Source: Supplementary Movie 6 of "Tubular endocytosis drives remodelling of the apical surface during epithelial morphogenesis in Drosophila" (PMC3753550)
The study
The authors film living Drosophila embryos during cellularization, when a syncytium of about 6,000 nuclei is divided into separate cells by ingrowing plasma membrane. They ask how the apical surface is reshaped at this stage and whether endocytosis has a part in it.

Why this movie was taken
It views Rab5, a small GTPase of early endosomes, from the side, as a check by a different method on surface views made with TIRF microscopy. The embryo carries EGFP inserted at the endogenous Rab5 locus, so GFP::Rab5 (white) is made at physiological levels; no other mutation or treatment is mentioned. It is a single panel: a sagittal cross-section by two-photon microscopy. The printed clock runs from 0.00 to 25.39 min (whether the digits after the point are decimals or seconds is not stated).5 s apart; most images appear to be shown twice. Scale bar 5 µm.

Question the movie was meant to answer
Where is Rab5 in the cell layer during cellularization, and does the number or position of Rab5 puncta change with time?

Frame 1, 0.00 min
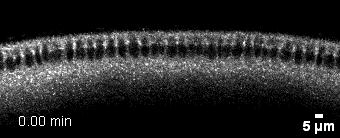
The outer layer of this embryo is a sheet of nuclei in shared cytoplasm that is being partitioned. During cellularization, plasma membrane grows inward between the nuclei while the apical surface, initially rich in microvilli-like folds, is known to flatten. Endocytosis could help by removing apical membrane. Rab5, in its GTP-bound form, sits on early endosomes and promotes their fusion and the sorting of cargo, so bright GFP::Rab5 puncta probably mark endosomes, while the haze includes cytosolic protein and unresolved vesicles. Because the tag is at the endogenous locus, changes should reflect redistribution or turnover of normal Rab5 rather than overexpression.

The nuclei exclude Rab5 and form a single row of ovals, already elongated: the best-centred span about 11 µm, with the lower 8 µm darkest and the upper end veiled by Rab5-rich cytoplasm in the section. Rab5 fills the cytoplasm above them and concentrates in clumps, roughly one per gap, about 7-8 µm below the surface beside the nuclei's upper parts, with some streaks running further down. These may be endosomes near centrosomes or furrows, but membrane is unlabelled, so furrow depth cannot be read. Below the nuclei lies a broad, punctate basal pool; its inward fading may reflect yolk as well as signal lost with depth. The test is whether the apical pool changes.

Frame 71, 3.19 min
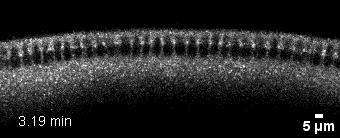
The clumped Rab5 pool persists beside the nuclei's upper parts while it sinks very slowly. At the better-resolved edge of the section, individual clumps keep their places between nuclei for about two minutes, drifting only slightly with them. Single early endosomes usually move, fuse or mature faster, so each clump is probably a cluster whose members turn over, perhaps held near the centrosomes by dynein on microtubules. Anchoring at nascent furrows would look similar, because neither structure is labelled.

The row as a whole lies about 0.7 µm further below the surface than at the start, a shift seen in the centre and both flanks of the section, whereas the nuclear bases have moved less. That is roughly 0.25 µm/min, slow enough to miss by eye, and it would suit a slowly advancing furrow better than a fixed apical anchor. The best-centred nuclei have gained perhaps 1 µm and now span about 12 µm, but some drift through the optical section, so elongation is only suggested. The number of clumps shows no trend, and the basal pool stays broad and punctate with no clear transfer to the apical side.

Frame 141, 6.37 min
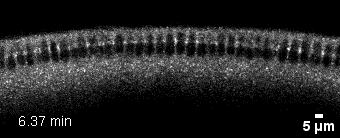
The clumped Rab5 pool keeps moving inward, still slowly, without changing visibly in number. The clumps and narrow streaks remain lodged between the upper halves of neighbouring nuclei, but their row now lies about 9.5 µm below the surface, some 1 µm deeper than at 3.19 min. The nuclear bases have moved in by about the same amount, so the row keeps its place relative to them and the descent is easily missed. Individual clumps brighten or vanish as the nuclear row shifts through the section: they are sharp beside well-centred nuclei and weak where the nuclei blur into a low, continuous band. Much of this local change therefore probably reflects which gap is being sampled, rather than endosomes forming or dissolving.

That clumps recur at one level in gap after gap supports a shared organizing cue, such as furrow membrane or apical centrosomes. The best-centred nuclei now span about 13-14 µm, if their dimmer apical ends are included, so they have elongated gradually, as microtubules around the nuclei are thought to make them do at this stage. The basal pool is slightly dimmer, but so is the apical haze, which points to bleaching. No Rab5 visibly moves apically from the basal pool.

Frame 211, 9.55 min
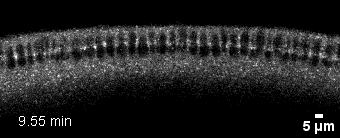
The Rab5 row is now descending faster and moving along the nuclei rather than with them. It has gained more than 2 µm of depth since 6.37 min, about 0.7 µm/min against 0.3 µm/min earlier, and lies near 12 µm, close to nuclear mid-height. The nuclear bases have moved inward by only about 1 µm, and the best-centred nuclei, at roughly 14 µm, are hardly taller than before. Their apical halves look dimmer than their basal halves, probably because Rab5-rich cytoplasm overlaps them within the optical section.

A row that slides down past the nuclei weakens centrosome anchoring, since centrosomes sit above the nuclei. Endosomes gathered at an advancing furrow front fit better: in other embryos, furrow ingression switches from a slow to a fast phase (PMC4958320), and the row speeds up in the same way. Endosomes packed into the narrowing cytoplasm between nuclei remain possible. Streaks beside one nucleus last about two minutes, then fade as it blurs out, so their loss is not clearance. Clump number shows no clear trend. The basal pool is slightly dimmer, again roughly in step with the apical haze, so bleaching is the simplest reading.

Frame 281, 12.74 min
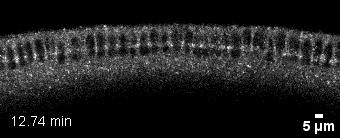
The clumped Rab5 pool keeps moving inward as a level row, now in the lower half of the nuclei. It lies roughly 2 µm further from the embryo surface than at 9.55 min, while the nuclear bases have hardly moved, so the row is advancing along the nuclei. As nuclei in the central stretch blur, vertical streaks between their upper halves fade while clumps at this level persist and join into an almost continuous line.

Passive packing between nuclei does not readily explain such a narrow, descending level. Endosomes gathered near advancing furrow tips fit better, and loss of Rab5 function is known to slow or disrupt ingression (PMC10445802); a section grazing this membrane network would show a line. Without a membrane marker, this remains an inference.

Two new behaviours appear. Small bright Rab5 puncta now stand out near the apical surface: about eight last 20 s or more at any moment, against one or two before 9 min, and some persist for minutes. They may be early endosomes taking up apical membrane. Fading haze makes them easier to see, but their number also rises at fixed brightness. Above the row, many other puncta slip inward between the nuclei and almost none move outward. The basal pool is slightly dimmer.

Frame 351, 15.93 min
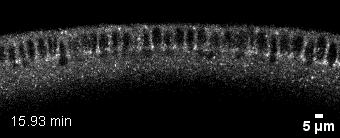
The embryo now sends Rab5 puncta inward between its nuclei while the clumped row reaches the bases of many of them. Of the puncta that travel more than 1.5 µm beside the nuclei, nearly all go basally; one leaves the apical cytoplasm near 14.9 min and covers about 3 µm in the next minute, several times faster than the row. Kinesin could carry endosomes this way, since microtubule plus ends point inward at this stage (PMC10449164), or they may ride on lateral membrane as it is drawn down.

The row has gained roughly 2 µm of depth since 12.74 min. In most nuclei the dark base once visible below it has filled with Rab5 signal, and they now end near the row, some 3 µm shallower than before; a few still project deeper. Nuclei may be squeezed upward as the furrow front passes them, although a changed section could contribute. Near one edge, clumps flank the nuclei and, for the last minute or so, join into a shelf beneath one of them. Endosomes around furrow canals widening under the nuclei would give this pattern.

Apical Rab5 puncta keep their raised number, about eight at a time, and single bright ones stay at the surface for a minute or more. The basal pool and apical haze dim together, as bleaching would make them.

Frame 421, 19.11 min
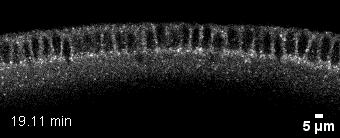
The clumped Rab5 pool has consolidated into an almost unbroken band just beneath the nuclei. At 15.93 min, clumps mostly sat in the corners between nuclear bases. Over the next minute or two they spread under one nucleus after another, and the band is now continuous beneath even well-centred nuclei, so a section grazing the furrow network is a weaker explanation. The band has also deepened by about 2 µm, keeping its earlier pace, while the nuclear bases have moved in by only about 1 µm.

Endosomes at widening furrow canals would fit. Alternatively, once below the nuclei, they may simply be free to spread sideways. The band has brightened although the apical haze and basal pool have both faded, in step with each other as bleaching predicts, so Rab5 is gathering here. One source is visible: thin Rab5 streaks run along much of the nuclear height, probably beside lateral membranes, and puncta travel along them almost exclusively inward, at 1-2 µm/min on average. They may join the band, though their arrival cannot be told from local recruitment.

Apical puncta remain at the raised level reached earlier, about eight or nine lasting 20 s or more at a time, with no further clear rise.

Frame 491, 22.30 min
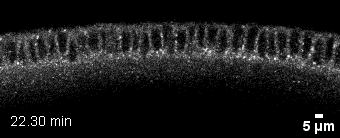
The subnuclear Rab5 band continues inward and broadens. Its brightest level has deepened by a further 1-2 µm since 19.11 min, and its basal edge has moved in by about 2 µm, while the nuclear bases have advanced by only about 1 µm, so the once-thin band has become a looser zone beneath the nuclei. Endosomes probably occupy the cytoplasm opening between the nuclei and furrow tips that have moved beyond them. If so, the band's basal edge would mark the furrow front better than its centre does. Section drift could also broaden it.

Between nuclei, Rab5 puncta keep travelling along the lateral streaks, and overwhelmingly inward: one moves from about 7 to 12 µm below the surface in under two minutes. Outward runs of similar length are rare. Such one-way traffic would help supply the subnuclear zone, whether motors carry the endosomes or the lateral membrane carries them along.

From about 21 min the nuclear bases start to lose their even register, and some neighbours differ by more than 3 µm. Near the apical surface, Rab5 puncta stay at their raised number, mostly toward one side, without a clear further increase. The basal pool keeps dimming with the rest of the embryo, while the band stays bright against it.

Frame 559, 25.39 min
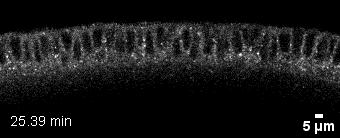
The nuclear row is losing its even register, and the subnuclear Rab5 pool is spreading with it. The stagger grows gradually and is obvious by about 23.8 min, when many neighbouring bases end more than 3 µm apart. Rab5 clumps fill the cytoplasm under the shallower nuclei, so the band breaks into patches and loses contrast, while its weaker basal edge lies another 1-2 µm deeper. Endosomes probably now disperse through the basal cytoplasm of nearly complete cells rather than stay at one level. Independent nuclear movement could cause the stagger, since nuclei in the germband are known to disperse from a common plane soon afterwards (PMC12697561), but the section is also shifting, as nuclei change from frame to frame, so tilt remains possible.

Inward traffic continues: one bright punctum leaves the apical cytoplasm near 22 min and runs about 6 µm down beside a nucleus in under a minute and a half. Apical puncta are still more numerous relative to the haze than at the start, though their raw brightness has fallen with the whole embryo's. Over the movie, Rab5 changes in three ways: its clumped row moves from beside the nuclei to beneath them, apical puncta become more numerous in mid-movie, and puncta then travel inward between the nuclei.

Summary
During cellularization, furrow membrane divides shared cytoplasm into cells while nuclei elongate. Endosomes carrying Rab5 probably sort the membrane taken up meanwhile; here only Rab5 and the nuclei that exclude it are visible. At 0.00 min the nuclei span about 11 µm, with a row of Rab5 clumps beside their upper parts, 7-8 µm below the surface, and a broad pool beneath. By 6.37 min the nuclei reach 13-14 µm and the row has sunk to about 9.5 µm. It then descends faster, past the nuclei: near mid-height at 9.55 min, in their lower half at 12.74 min and at the bases of many by 15.93 min. By 19.11 min it is an almost unbroken band beneath the nuclei; it broadens basally by 22.30 min and breaks into patches by 25.39 min as the nuclei lose register, a change that begins near 21 min. Meanwhile small apical puncta become more numerous from about 10 min, and puncta between the nuclei travel inward. The deep pool dims roughly in step with the apical haze, as bleaching predicts. Endosomes gathered near advancing furrow tips would explain the row, but membrane is unlabelled.

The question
Both position and number change. Rab5 lies throughout the cytoplasm outside the nuclei, and its brightest clumps move from beside the upper nuclei (0.00, 6.37 min), to the lower nuclear half (12.74 min), to beneath the nuclei (19.11 min), then spread (25.39 min). Within 3.5 µm of the surface, puncta lasting at least 20 s rise from one or two at a time before 9 min to about eight by 12.7 min, and stay between roughly seven and eleven. Part of this reflects fading haze that exposes faint puncta: at fixed brightness the rise is smaller and falls back late as the signal fades. The section therefore supports, in direction but not in size, the strong increase in surface puncta in the paper's TIRF movie (Supplementary Movie 5). Clumps cannot be counted as single endosomes.

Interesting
The row descends at about 0.3 µm/min until 5 min and 0.6-0.7 µm/min from 6 to 24 min. Furrow ingression is known to switch from slow to fast (PMC4958320), so endosomes may travel with furrow tips. I am confident of the descent and moderately so of this cause. Imaging Rab5 with a furrow-canal marker, and blocking ingression, would test it.

From about 10 min, puncta beside the nuclei move almost only inward, typically at 1-2 µm/min and some at 3-4 µm/min. Kinesin on microtubules whose plus ends point inward (PMC10449164) could carry them, or lateral membrane could draw them down. I am confident of the direction, unsure of the motor. Kinesin inhibition, and tracking Rab5 against a mark on the lateral membrane, would separate these.

The subnuclear band brightens between 15.93 and 19.11 min while haze elsewhere fades. Arriving endosomes may feed it, or Rab5 may be recruited locally. I am fairly sure of the gain, unsure of the source. Photoconverting apical Rab5 would show whether it arrives there.

